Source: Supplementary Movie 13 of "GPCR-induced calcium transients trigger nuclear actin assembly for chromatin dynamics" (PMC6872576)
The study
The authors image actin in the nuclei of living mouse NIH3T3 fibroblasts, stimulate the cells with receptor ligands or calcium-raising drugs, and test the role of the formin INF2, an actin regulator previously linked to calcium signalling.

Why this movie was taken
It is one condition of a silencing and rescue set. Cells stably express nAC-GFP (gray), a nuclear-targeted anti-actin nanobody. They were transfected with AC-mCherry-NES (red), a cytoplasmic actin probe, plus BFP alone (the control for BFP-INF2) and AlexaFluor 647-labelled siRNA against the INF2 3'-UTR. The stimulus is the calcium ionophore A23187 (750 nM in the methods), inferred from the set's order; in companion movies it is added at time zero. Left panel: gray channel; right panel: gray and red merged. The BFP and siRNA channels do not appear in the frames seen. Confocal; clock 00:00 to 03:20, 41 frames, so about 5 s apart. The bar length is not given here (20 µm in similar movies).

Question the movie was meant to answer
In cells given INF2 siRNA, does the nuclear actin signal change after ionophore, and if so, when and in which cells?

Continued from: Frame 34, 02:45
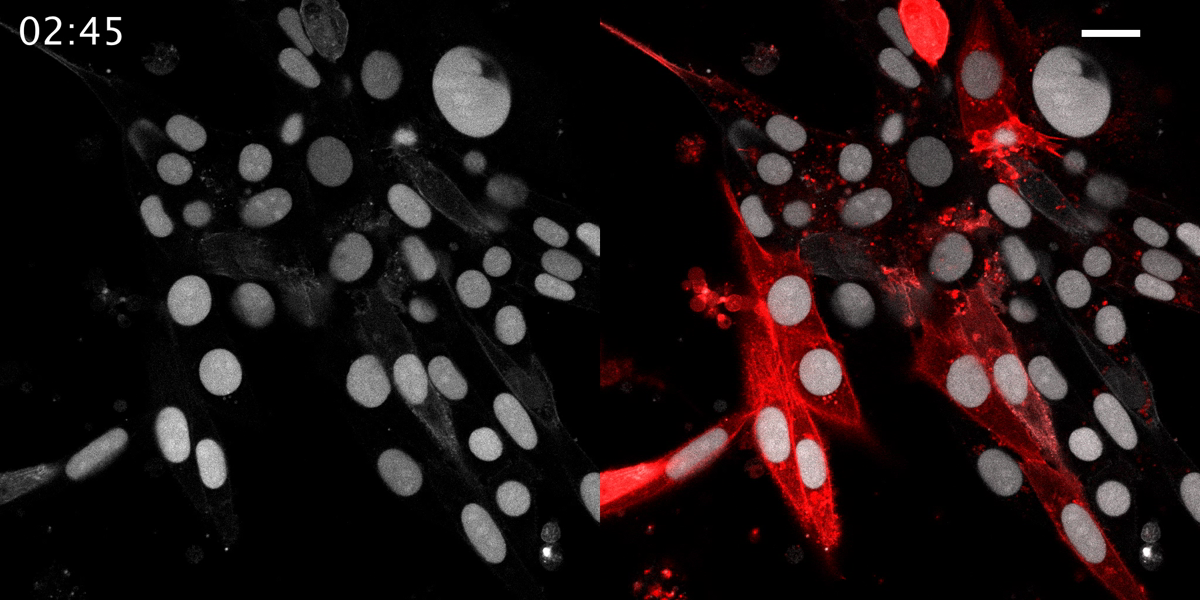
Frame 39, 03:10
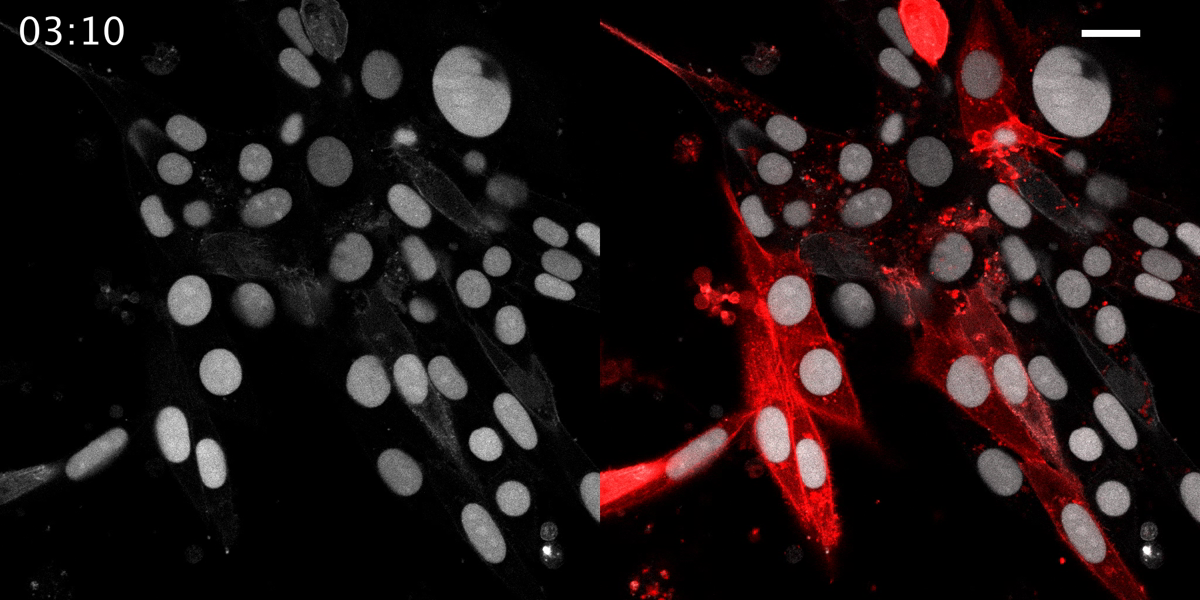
The nuclei still assemble no detectable actin at 03:10, close to the end of the recording. nAC-GFP stays diffuse in every nucleus in focus, with no filaments or rim, and cells carrying AC-mCherry-NES keep their stress fibres and borders without building a perinuclear ring. The small loop beside the upper nucleus of the left-hand cells persists without spreading around the nucleus, so it remains a local structure.

A blind probe is an unlikely explanation for the silence. In the set's control-siRNA movie the same nanobody clearly lights up nuclear filaments and rims, and here, where it has leaked into the cytoplasm of elongated cells, it faintly marks their edges and some streaks. Short filaments or a small shift from monomer to polymer could still escape detection. No cell, transfected or not, has responded, which fits loss of INF2 downstream of calcium.

The cell remnants beside the left-hand cells keep shifting slightly, still carrying both probes.

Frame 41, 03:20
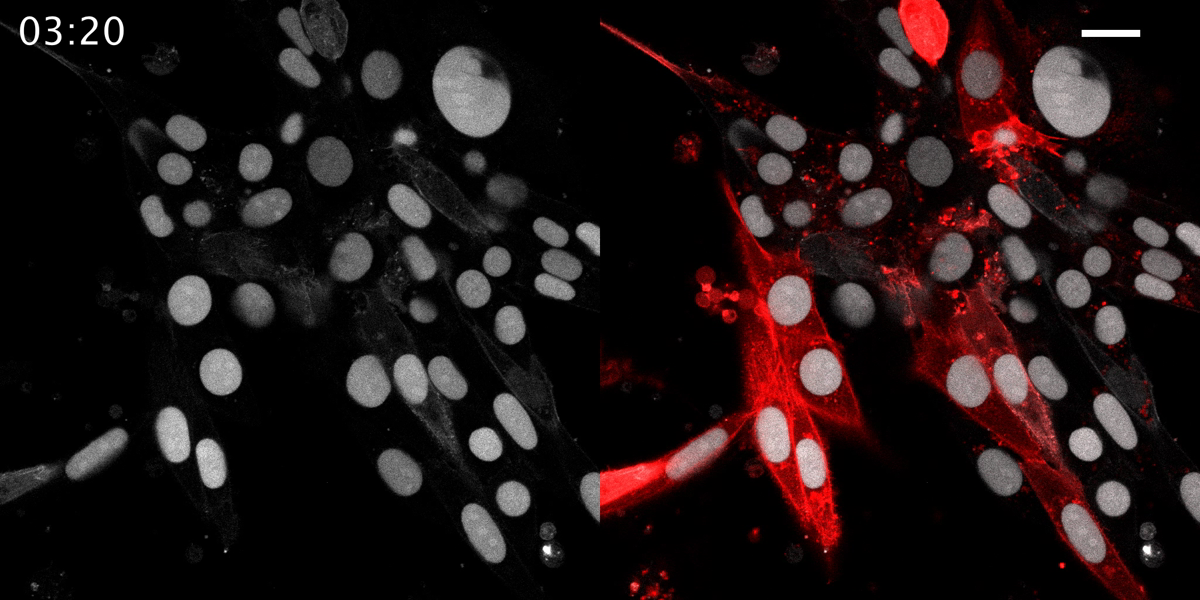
The recording ends with the nuclei still at rest. From 03:10 to 03:20, nAC-GFP stays diffuse in every nucleus in focus, with no filaments or rim, and AC-mCherry-NES builds no perinuclear ring. In the left-hand spread cells, the small loop of cytoplasmic probe beside the upper nucleus is sharper at 03:20 but no larger than before. It has stayed in one place since about 02:45, so it is probably a lasting membrane fold, vesicle or attached fragment rather than a calcium-driven ring.

For the movie's question, then, no nucleus shows a detectable actin response at any time in these 200 seconds, in cells with or without the cytoplasmic probe. The set's companions make this meaningful: control-siRNA nuclei build rims and filaments from about 00:15–00:25, and some nuclei in the INF2-CAAX rescue movie do so too. The simplest reading is that calcium rose but, without INF2, was not converted into actin assembly. The movie cannot itself show that calcium rose or that INF2 was lost. BFP-INF2, if it lacks the targeted 3'-UTR, escapes silencing, so the responders in the rescue support a specific siRNA effect.

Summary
Calcium can activate the formin INF2. In responsive cells it drives a brief burst of actin assembly on the endoplasmic reticulum and around the nucleus, peaking within about a minute (PMC5140269), and in NIH3T3 cells also inside the nucleus (PMC11549082). A23187 bypasses receptors, so INF2 siRNA tests the step after calcium entry.

At 00:00 the nuclei hold nAC-GFP almost evenly, while AC-mCherry-NES marks stress fibres and borders in a minority of cells. During the first scan the upper nuclei are displaced together but the lower ones are not, probably a jolt from drug addition; the small nubs are gone by 00:05 and the focus settles by about 00:20. From then to 03:20 the nuclei build no detectable filaments or rim, and the labelled cells form no continuous perinuclear ring. The nuclei dim slightly, by under a tenth, by about 00:50 and then hold; control and rescue nuclei dim similarly, so this is probably optical. The nuclei keep their outlines and size, and the attached cells stay spread with a steady cytoplasmic texture. A small loop of cytoplasmic probe appears beside one nucleus at about 02:40 and stays. The other changes are in loose material: dead-cell remnants shift, and a speckled body settles beside the lower-right nuclei at 01:05–01:10.

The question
After ionophore, the nuclear actin signal does not visibly change its pattern in any cell in focus, with or without the cytoplasmic probe. The movie answers this descriptive question clearly: 00:15, 01:05, 02:20 and 03:20 all show diffuse nAC-GFP, and 5 s sampling should have caught a burst lasting tens of seconds. None of 27 measurable nuclei gained as much as 30% in fine texture in the first minute or so, against 10 of 17 in the control-siRNA movie and 4 of 15 in the BFP-INF2-CAAX rescue movie. In the control the first rims appear at about 00:15 and filaments by 00:20–00:25. Short filaments, small shifts or events outside the plane could be missed.

Alone, it answers only partly whether INF2 is required. The control shows that these cells can respond, and the partial rescue supports a specific siRNA effect. Without a calcium reporter, visible siRNA or a measure of INF2 in this dish, failed stimulation or incomplete silencing cannot be formally excluded.

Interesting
A few elongated cells hold nAC-GFP mainly in the cytoplasm and along their edges, around a dim, nucleus-like oval in some (00:00 to 03:20). They may import the probe poorly, express a truncated form or have recently divided. The distribution is clear, its cause uncertain. A DNA dye, an inert nuclear-import reporter and longer imaging would test this.

Some oval nuclei contain small, fixed pale spots (00:15, 01:05). These could be local actin or probe enrichment at a nuclear body or heterochromatin. I am moderately sure they are real structures, but not that they are actin. Co-imaging DNA and nucleolar markers, with GFP-NLS as a control, would help.

The large body near the upper border fills evenly with nAC-GFP, with pale spots and a dark notch. It is about 28 µm across if the bar is 20 µm, against about 12 µm for a typical nucleus. The notch changes only with the early focal disturbance and is then nearly stable, and the body does not move. It could be a giant, folded, perhaps polyploid nucleus, or a rounded or dying cell whose probe has spread. My confidence is low; a DNA dye, a viability dye and z-stacks would decide.

